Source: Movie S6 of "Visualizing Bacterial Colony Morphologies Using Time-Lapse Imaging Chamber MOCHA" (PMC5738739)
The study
The authors build a humidified chamber for time-lapse photography of microbial growth at the scale of millimetres to centimetres. Two stacked glass petri dishes are joined by a paper wick, so that water in the lower dish feeds the agar in the upper one. They film various bacteria and a fungus in it.

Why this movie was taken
It is the example of a eukaryote grown in the chamber. A single fungus, whose species is not given, is grown on a rich agar plate and photographed from above with a standard digital camera. It is a single view in ordinary colour photography, with no fluorescent marker or stain, so colours and shadows come from the specimen, the agar and the lighting. No drug or other treatment is mentioned. The general methods give one picture every 10 min and movies made at 33 frames/s; the interval and total duration are not stated for this movie specifically. No clock or scale bar is visible in the first and last frames, and the scale is not given.

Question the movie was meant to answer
Can the chamber be used to follow the macroscale growth of a fungal colony, and what of its form and surface can be seen over time?

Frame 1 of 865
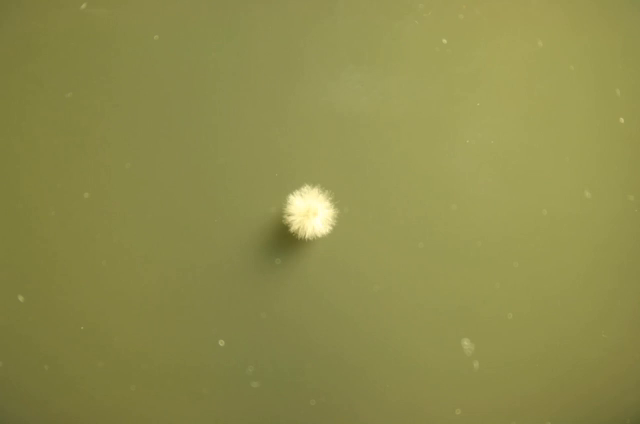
The system is a mycelium, the branching network of hyphae that makes up a filamentous fungus. In filamentous fungi generally, each hypha lengthens only at its tip: vesicles carry wall-building enzymes and membrane there, and turgor helps push the soft new wall outward (PMC8262946). Branching behind the tips multiplies the growing points, so a colony spreads outward as a disc. Submerged hyphae secrete enzymes and absorb nutrients from the agar, then feed aerial hyphae, whose water-repellent walls, coated with hydrophobins in many but not all species (PMC3032640), help them stand in air and often bear spores. The chamber keeps the agar moist, and the movie asks whether this spread and the colony's changing surface can be followed over a long run.

The fungus is already an established young colony, well past germination, with nearly all the plate still uncolonised. Its near-circular outline suggests similar advance in every direction, as expected on uniform rich medium. Fine tufts radiate from the centre, and the colony casts a shadow onto the agar, so aerial hyphae already form a raised, fluffy cushion. The pale mat probably reflects light scattered by unpigmented hyphae and the air between them; no dark spore mass is evident, though pale spores cannot be excluded. Any thin submerged margin beyond the fluff is not resolved.

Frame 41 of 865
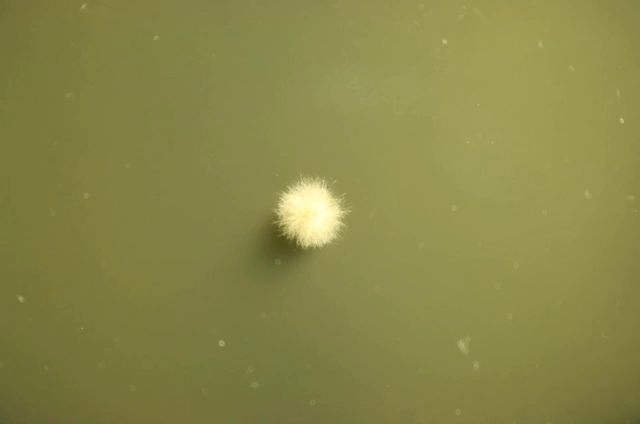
The mycelium is extending outward on all sides: the fluffy colony widens by about a quarter, its area growing to roughly 1.6 times, in small, fairly even steps with no pause or burst. That steadiness fits extension by tips near the margin. In other moulds, only a peripheral zone of hyphae supplies the advancing tips, so radius tends to grow linearly rather than exponentially; this interval is too short to prove that here.

The edge becomes more ragged as fine tufts project past the dense mat, some further than their neighbours, so aerial hyphae are probably lengthening at unequal rates. From above, some of the widening could be aerial threads arching out over agar that submerged hyphae may or may not have reached. Behind the edge, the gaps between radial tufts partly fill in, probably through branching and new aerial growth. The mat stays pale, with no visible pigmented sporulation.

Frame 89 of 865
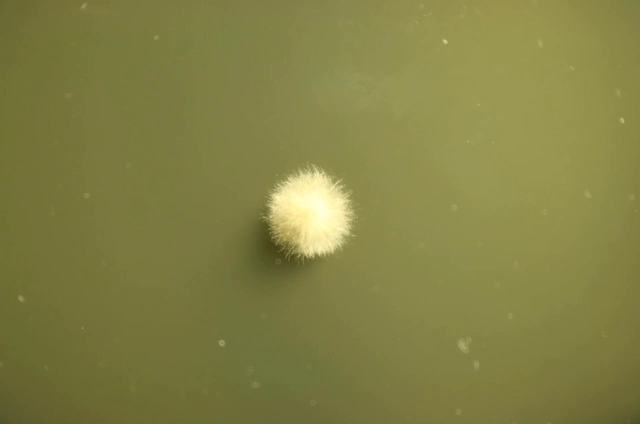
The mycelium keeps spreading on all sides and is, if anything, still picking up speed. The colony widens by roughly 30% over this slightly longer interval; its dense edge gains nearly a third more width per frame than before, while its outermost threads gain only a little more. The proportional rate of the dense mat has barely fallen, so this stretch cannot yet tell exponential from linear spread. A young colony would be expected to accelerate while the zone of hyphae feeding its margin is still deepening. The similar advance on all sides gives no sign that nutrients or moisture are limiting growth.

At the edge, some projecting tufts become shorter relative to the surrounding fluff as the mat fills in around them, while new tufts stand out elsewhere. Their lead is thus temporary, with no fast sector forming. Behind them the radial texture becomes finer and more continuous, probably through continued branching and aerial growth. Late in the interval a dim patch becomes just discernible on the flank nearest the cast shadow, so the cushion there may be falling away from the light. No pigmented sporulation is visible.

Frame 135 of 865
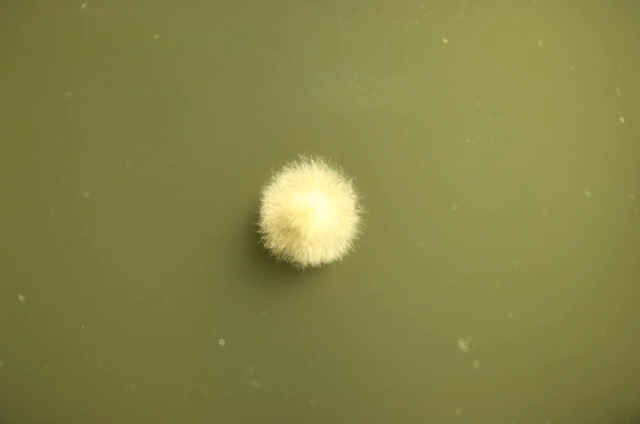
The mycelium is advancing at the pace it reached in the last interval, widening by a fifth to a quarter on all sides with almost the same gain per frame. Growth at the previous proportional rate would have widened the dense mat by nearly 30%, so linear spread now begins to show, as expected if a peripheral zone of fixed depth feeds the margin. The fringe of aerial tufts stays about as deep as before while the mat enlarges behind it, so the dense felt fills in about as fast as the edge moves out.

In the interior, the aerial mycelium no longer has a uniform surface. The dull patch just off-centre, faint at the start of the interval, becomes a distinct feature. Its own ground hardly darkens; it stands out mainly because the margin moves past it and the newer mat beyond it is as pale or paler. It lies on the same flank as the shadow cast on the agar, so the simplest reading is self-shading: the older centre has probably grown into a mound, or the flank beside it has sagged or grown less densely. Early pigment, spores or wetting by exudate could also dull it, but a one-sided start argues for relief over age-dependent sporulation, which would more likely form a central disc or ring.

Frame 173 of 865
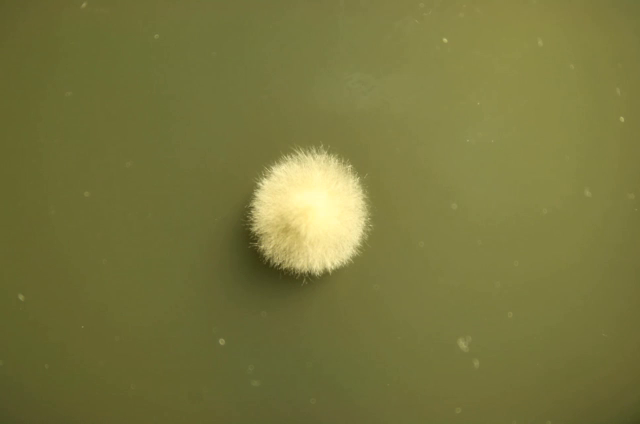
The mycelium keeps advancing on all sides, with the colony widening by about 15% in small, even steps. The width gained per frame is similar to before, so the tips still show no sign of running short of nutrients or water. Fine aerial tufts lead the edge by varying amounts and the felt behind them continues to fill in, keeping the outline nearly circular.

The older mycelium holds its new relief. The dull patch stays beside the centre while the margin moves away from it, so it belongs to established aerial growth rather than to the advancing front. It broadens softly outward along the shadowed flank but does not encircle the centre, which strengthens the self-shading reading: the centre is probably a mound with a less-lit slope, perhaps with looser or sagging hyphae there. Sporulation limited to one side is less likely, though local wetting remains possible. No clearly pigmented spore zone has appeared.

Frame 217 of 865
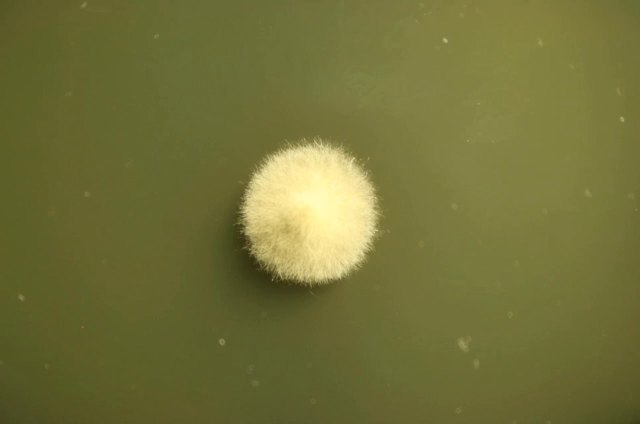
The mycelium keeps advancing at close to its earlier linear pace: the colony widens by roughly 13 to 15% on all sides, with no pause. The peripheral hyphae are evidently still well supplied, though the frames cannot show how deep that supply zone is. The outline becomes slightly smoother, as the leading aerial tufts now form a shorter, more even fringe relative to the enlarged colony. Neighbouring hyphae have probably branched and filled the gaps between early leaders.

In the interior, the aerial felt looks finer and more continuous, while the dull patch stays beside the centre and spreads softly down the same flank, opposite the brightest slope. This pairing of lit and dim sides fits a central peak in the mat better than a ring of maturing spores. Locally looser or wetted hyphae could still deepen the darkest spot. The aerial mycelium remains pale, with no distinct pigmented spore zone.

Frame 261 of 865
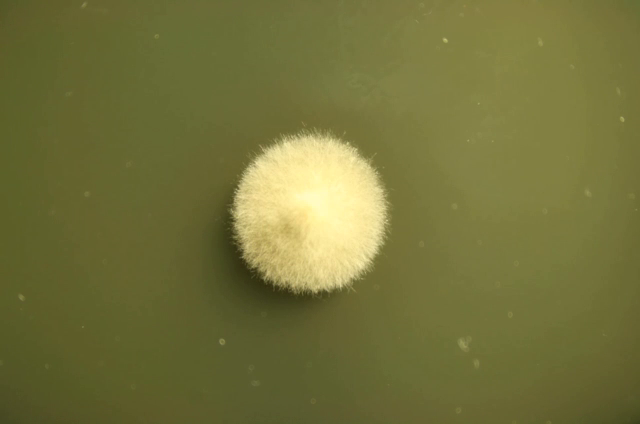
The mycelium keeps adding new growth at its margin at nearly the same linear pace, widening by about 13 to 14% in small, even steps on all sides. That is slightly less in proportion than over the previous interval of equal length, while the width gained per frame is unchanged, as steady linear growth predicts. Nothing yet suggests that peripheral hyphae are short of nutrients or water.

The older aerial mycelium stays put while the edge moves away: the central peak and the dull spot beside it hold their place on the plate and do not enlarge in step with the colony. This fits expansion by tip growth, in which hyphal walls behind the tips have stiffened and no longer stretch. The spot neither darkens clearly nor spreads into a ring, so fixed relief, perhaps with locally looser hyphae, remains likelier than progressive sporulation. The leading tufts still form a short fringe, with felt filling in behind them.

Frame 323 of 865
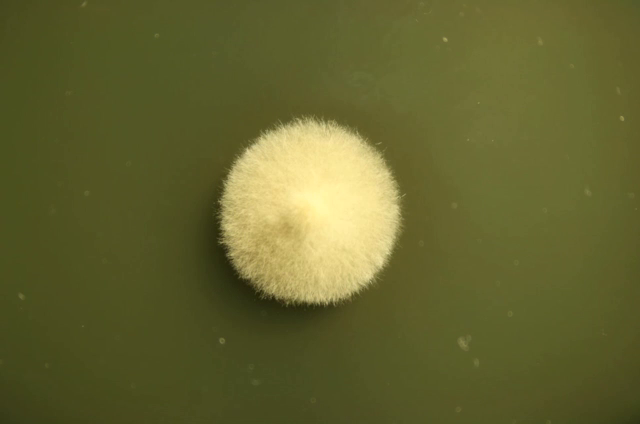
The mycelium is still advancing at the linear pace set by its margin, widening by about 17% on all sides in small, even steps. The width gained per frame matches the previous interval, whereas growth at that interval's proportional rate would have widened the colony by about 20%. The proportional rate therefore keeps falling, which supports expansion fed by a limited peripheral zone rather than by the whole mycelium. Marginal hyphae show no sign of shortage or of slowing from accumulated waste.

Individual aerial tufts briefly stand ahead of the edge and are then overtaken by their neighbours, so the front stays nearly circular. The felt behind remains dense and finely fibrous, probably through continued branching. The central peak and its dull flank keep their place, and the shaded side extends softly onto newer mat, as a broad dome would. The slight overall dulling is shared by the bare agar, so it reflects lighting rather than pigment or sporulation.

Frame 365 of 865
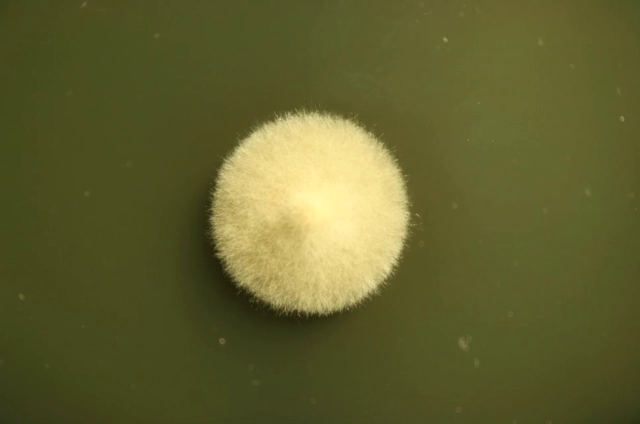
The mycelium continues its linear advance, widening by about 9 to 10% on all sides in small, even steps. The width gained per frame matches the last interval, so marginal hyphae still show no sign of shortage. A few fine aerial threads reach ahead of the edge, but the outline stays nearly circular: no group of hyphae has gained a lasting lead.

In the older aerial mycelium, the peak keeps its place and the dull spot beside it stays as dim as before, at about three quarters of the peak's brightness. Its outline looks a little less crisp against the broader shaded wedge on the same flank, but its ground has neither filled in nor deepened. A dimness that holds steady while the colony grows on argues against accumulating pigment or spores, and for settled relief such as a hollow or a patch of looser hyphae; a spot that stays wet could look the same. The opposite flank stays bright, as expected for a dome lit from one side.

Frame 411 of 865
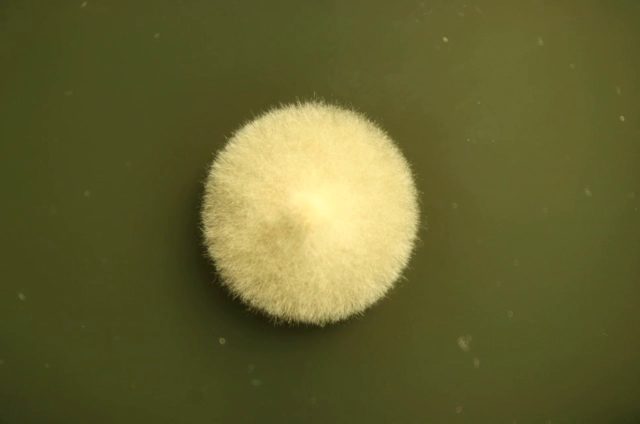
The mycelium keeps extending at its margin at the same linear pace, widening by another 9 to 10% on all sides. Marginal hyphae still appear well supplied, and the short fringe of aerial tufts is filled in as fast as it advances.

The older aerial mat keeps its peak, and its shaded side remains a wedge that opens from the peak toward the margin. A wedge suggests a shallow cone, whose slope faces the same way at every distance from the centre. Steady growth could build this shape: if the edge advances at constant speed and aerial hyphae keep thickening the mat behind it, height would increase with age toward the centre. Height is not measured, so this is an inference from the shading.

The dull spot beside the peak keeps its place and its depth of shade, so a local hollow or looser patch probably persists. No pigmented spore zone appears.

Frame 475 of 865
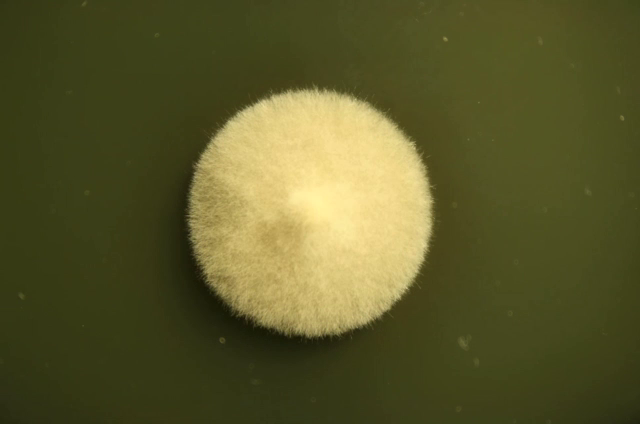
The mycelium is still extending at the linear pace set by its margin, widening by about 13% on all sides with the same gain per frame as before. Marginal hyphae therefore still appear well supplied, and their short aerial fringe remains even around a nearly circular front.

The older aerial mat is developing a less simple relief. The dull spot beside the peak stays in place and stands out more, mainly because the felt beyond it pales; that paler felt now partly separates it from the shaded flank near the margin. The shallow cone I proposed now looks too simple: a small steep peak, a flatter shoulder and a sloping rim would fit better. Aerial hyphae on the shoulder have probably grown up to a more even height while the rim keeps moving outward.

The spot is also slightly warmer in tone than equally dim felt elsewhere on the mat. Relief alone may therefore not explain it, and local wetting or faint pigment stays possible, though no ring of spores appears. The agar dims too, so overall darkening reflects lighting.

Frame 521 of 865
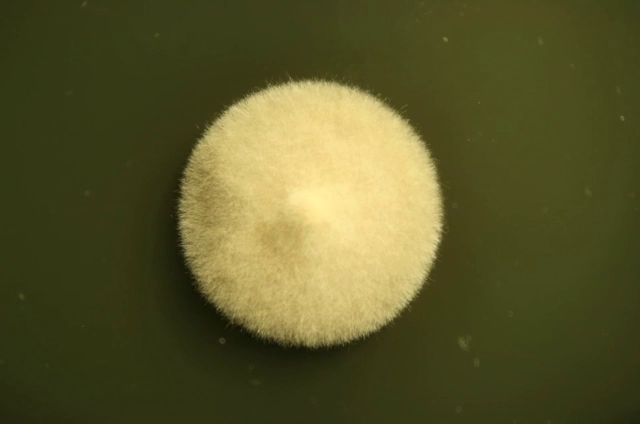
The mycelium keeps extending at the same linear pace, widening by about 8% on all sides with no pause, so the marginal hyphae still appear well supplied. A few thin aerial threads run ahead of the fringe, but none starts a lasting sector.

The two dull areas of the aerial mat now behave differently. The spot beside the peak stays fixed on the plate and keeps its depth, as expected for old hyphae that no longer stretch or move. The shaded patch at the rim on the same flank deepens and takes in the mat newly laid down as the margin passes. The ground it already covered stays as dim or dims further, and its inner border shifts outward much less than the margin does. The shade is thus extended by new growth rather than carried along by it. This fits the peak, shoulder and sloping rim I proposed if young aerial hyphae on this flank stand lower than the shoulder, so that a slope or step forms there; height is not measured. One-sided pigment or spores cannot be ruled out from brightness alone, but no sporulating ring appears.

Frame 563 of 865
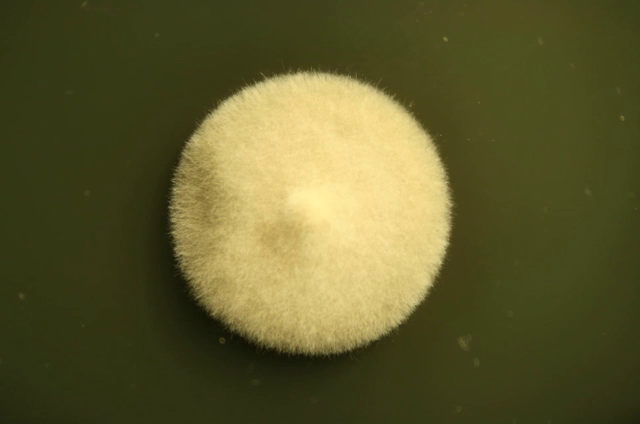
The mycelium keeps extending around its whole margin in small, even steps, widening by about 6%. The gain per frame is some 6 to 7% below the pace it has held since early in the run. That may be the first sign of slowing, but over a single interval it could still be scatter. Scattered aerial threads run ahead of the edge, yet the front stays nearly circular.

The rim patch on the dim flank deepens and spreads onto the newest mat, while its inner border moves out only about a quarter as far as the margin. The ground it covers has not become paler, so the shade is not passing over the mat like a wave; it marks growth laid down lower, looser or differently from the shoulder beside it. The spot beside the peak keeps its place and size, and its cause, a hollow, looser hyphae, local wetting or faint pigment, remains unresolved. No sporulating ring is visible.

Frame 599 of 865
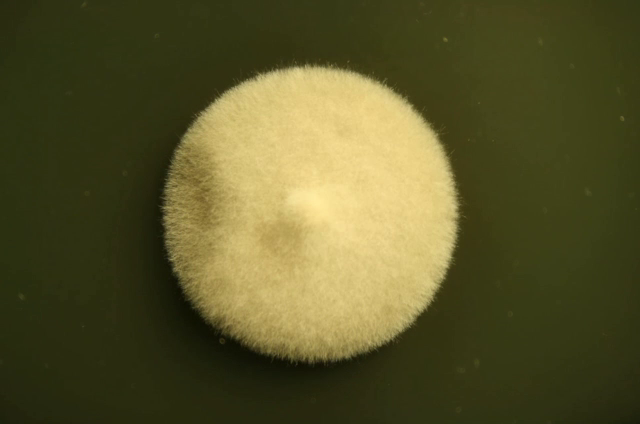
The mycelium is still extending around its whole margin, widening by about 5% in small, even steps. The gain per frame stays at the slightly lower level of the last interval, so the small dip was probably not scatter alone. The advance remains similar on all sides, and fine aerial threads lead the edge without starting a sector.

The rim patch on the dim flank deepens again and gains a sharper inner border against the pale shoulder, as if the aerial mat now ends in a steeper step there. That border moves outward less than half as far as the margin. A local hollow or patch of looser hyphae may add to the slope's shade.

The spot beside the peak stays fixed, and a much fainter one holds its place on the bright flank, where the peak would not shade it. Uneven aerial growth probably leaves such dips; no sporulating ring is visible.

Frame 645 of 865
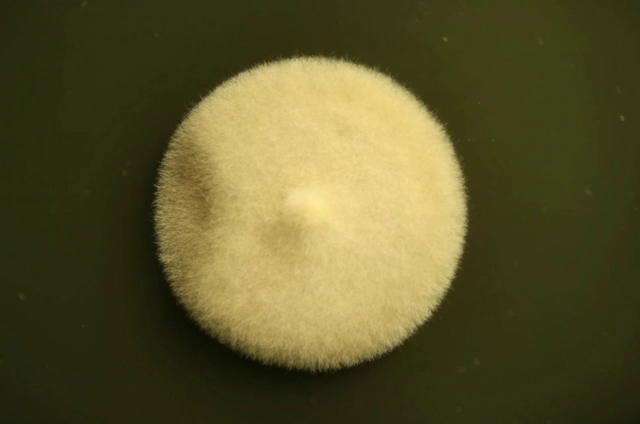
The mycelium is still extending evenly around its margin, widening by about 6%. The gain per frame has now stayed some 7 to 10% below its earlier steady level for three intervals, so the margin has probably slowed a little. The change is shared by all sides; the frames cannot say whether nutrients, water, temperature or waste products lie behind it.

The aerial mat is changing mainly on the dim flank, where the rim patch deepens, lengthens along the margin and sharpens against the pale shoulder. Its inner border barely moves while the edge beyond it advances, so the patch broadens outward. Aerial hyphae here have probably not filled up to shoulder height, leaving a hollow or looser felt that also lies in shade. A patch fixed in place makes local wetting or faint pigment harder to dismiss. The margin beside it advances as far as the opposite one, so whatever alters the mat is not holding back colony spread on that side.

The spot beside the peak and the faint dip on the bright flank hold their places, and no sporulating ring appears.

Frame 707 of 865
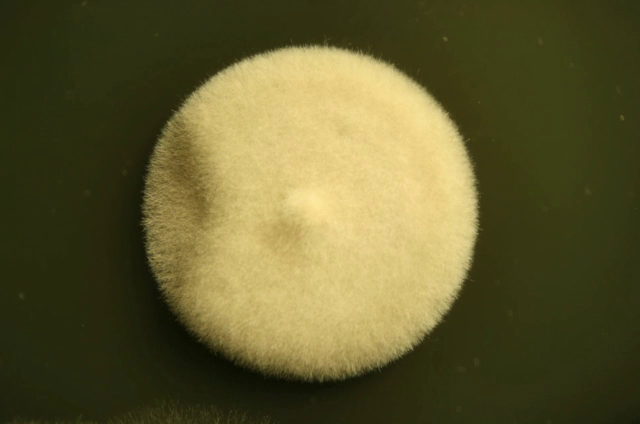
A second mycelium enters the view beyond the shaded edge of the main colony: a loose fringe of fine hyphae first becomes clear in the second half of this interval, then widens quickly. Its front covers ground several times faster than the main colony's radius grows, and its sparse, dull threads look unlike the dense pale felt. It is therefore probably a different fungus, perhaps a contaminant, although a satellite colony with long aerial hyphae arching inward cannot be excluded.

The main mycelium widens by about 7%, but its gain per frame is now about 16% below the steady pace of the first half of the run. The slowing began before the newcomer came into view and is similar on the far side, and the margin facing it advances about as far as the opposite one within the scatter. Contact therefore did not start it, though substances spreading from a fungus still out of view cannot be excluded.

On the dim flank, the rim patch's inner border moves little while dull felt broadens outside it. A faint concentric band also emerges behind the bright margin, so the shoulder may end in a shallow step around much of the colony, shaded strongly only on one side. No clear spore zone appears.

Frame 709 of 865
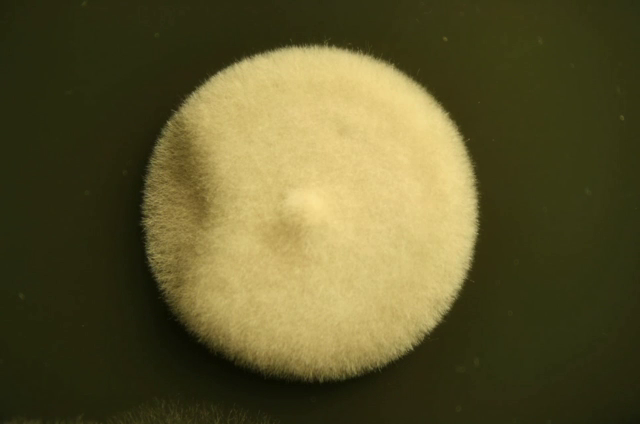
Neither mycelium changes enough to interpret over these two frames. At its established pace the main colony should widen by only about 0.2%, too little to resolve, so its apparently unchanged margin is not evidence that the tips have stalled. The peak, the spot beside it, the faint dip on the bright flank and the rim patch with its fixed inner border all keep their places, as expected of old aerial hyphae on this timescale.

The second mycelium's sparse fringe perhaps reaches slightly farther in, which would fit its faster spread, but the difference is close to the limit of what can be read from its fine, dim threads. Bare agar still separates the two fungi, so contact or inhibition cannot yet be judged. The slight difference in tone is shared by mat and agar, so it reflects lighting rather than pigment or sporulation.

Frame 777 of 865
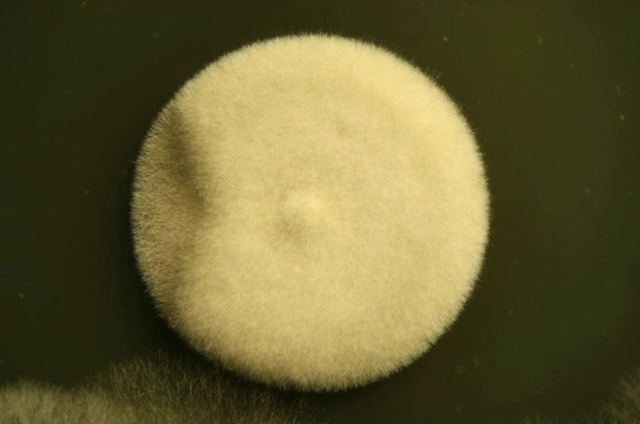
A second mycelium is rapidly colonising the agar that separated it from the main colony. Its front advances four to five times faster than the main colony's radius grows, and some threads now reach the shaded margin, though from above contact cannot be told from overhang. Behind the leading threads, the part lying away from the main colony becomes paler and denser, probably through branching and new aerial growth. Some of the dullness I treated as a trait of this fungus may therefore be the main colony's shadow, leaving its speed and loose fringe as the better evidence for a different species. About a third of the way through, a similar fringe enters on the far side of the view, followed by a smaller tuft between the two; they could be other colonies or the same one spreading round.

The main mycelium widens by 6 to 7%, now gaining about a quarter less per frame than in its steady phase. The approached margin slows no more than the opposite one, so no local inhibition shows. The rim patch keeps its inner border as its core sharpens. Around the peak, the one-sided shading fades: the dull spot beside it shrinks and loses much of its contrast, while the bright flank dims slightly. The old mat is probably levelling, through late filling of the dim side, settling of the bright side, or both.

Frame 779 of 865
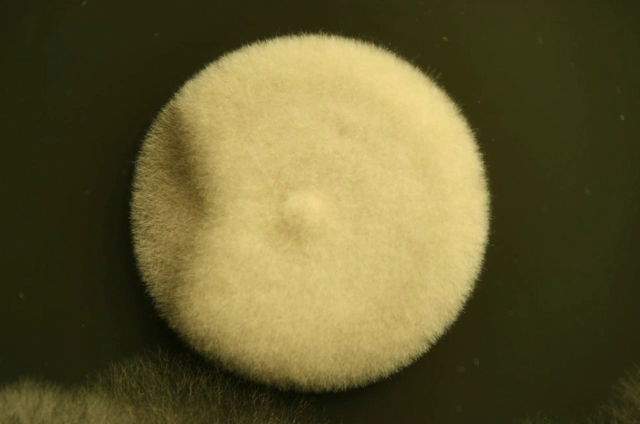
Neither fungus changes enough to interpret over these two frames. At its recent pace the main mycelium should widen by only about 0.2%, so its seemingly fixed margin does not mean that the tips have stopped where the second mycelium meets its shaded edge. Even the faster newcomer shows no clear advance: its leading threads and the paler, denser growth behind them look the same.

Where the two fungi overlap or touch, no cleared zone, dark line or collapse of aerial hyphae appears. That says little about compatibility, since such reactions in other fungi usually take hours to days to become visible. The few aerial threads leading the opposite margin, the central peak with its dull spot, and the rim patch all keep their form. The mat's slight dimming is an abrupt step shared by the bare agar, so it gives no evidence of pigment or sporulation.

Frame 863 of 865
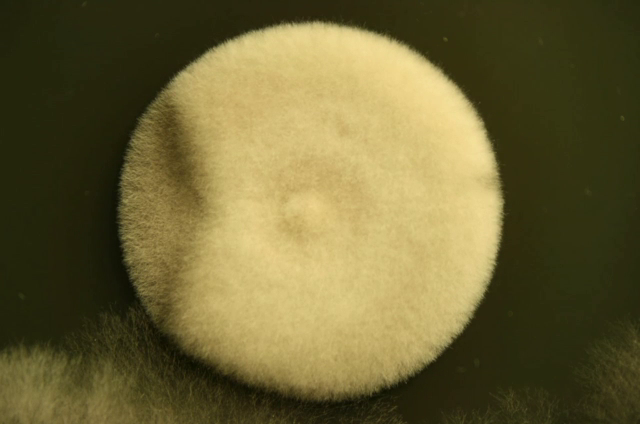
The main mycelium is still extending, widening by 6 to 7%, but its gain per frame is now about a third below that of its steady phase, and its old aerial mat is changing with age. A dull, warm-toned arc develops gradually around much of the peak, including the bright flank where one-sided shading cannot explain it, and it becomes warmer than equally dull felt elsewhere. Ageing hyphae there may be thinning, collapsing or beginning to make pigment or spores; no spores are resolved. Meanwhile the dim flank beside the peak brightens until it matches the bright one, leaving the spot as a small remnant, so the mat around the peak has probably levelled. The rim patch stays dark, so this is not simply a change of light. A short radial crease appears near the bright margin and persists, probably where neighbouring tufts failed to fill in.

The second mycelium's fronts still move roughly three to five times faster, with dense pale growth following. Fringes from both sides now nearly join below the main colony, consistent with one colony spreading round it, or several converging. The main margin facing the first newcomer gains about a quarter less than the opposite margin, possibly through local competition for nutrients or inhibition, though its threads and shadow blur that edge. No clear barrier forms, and no newcomer threads are seen crossing onto the pale mat.

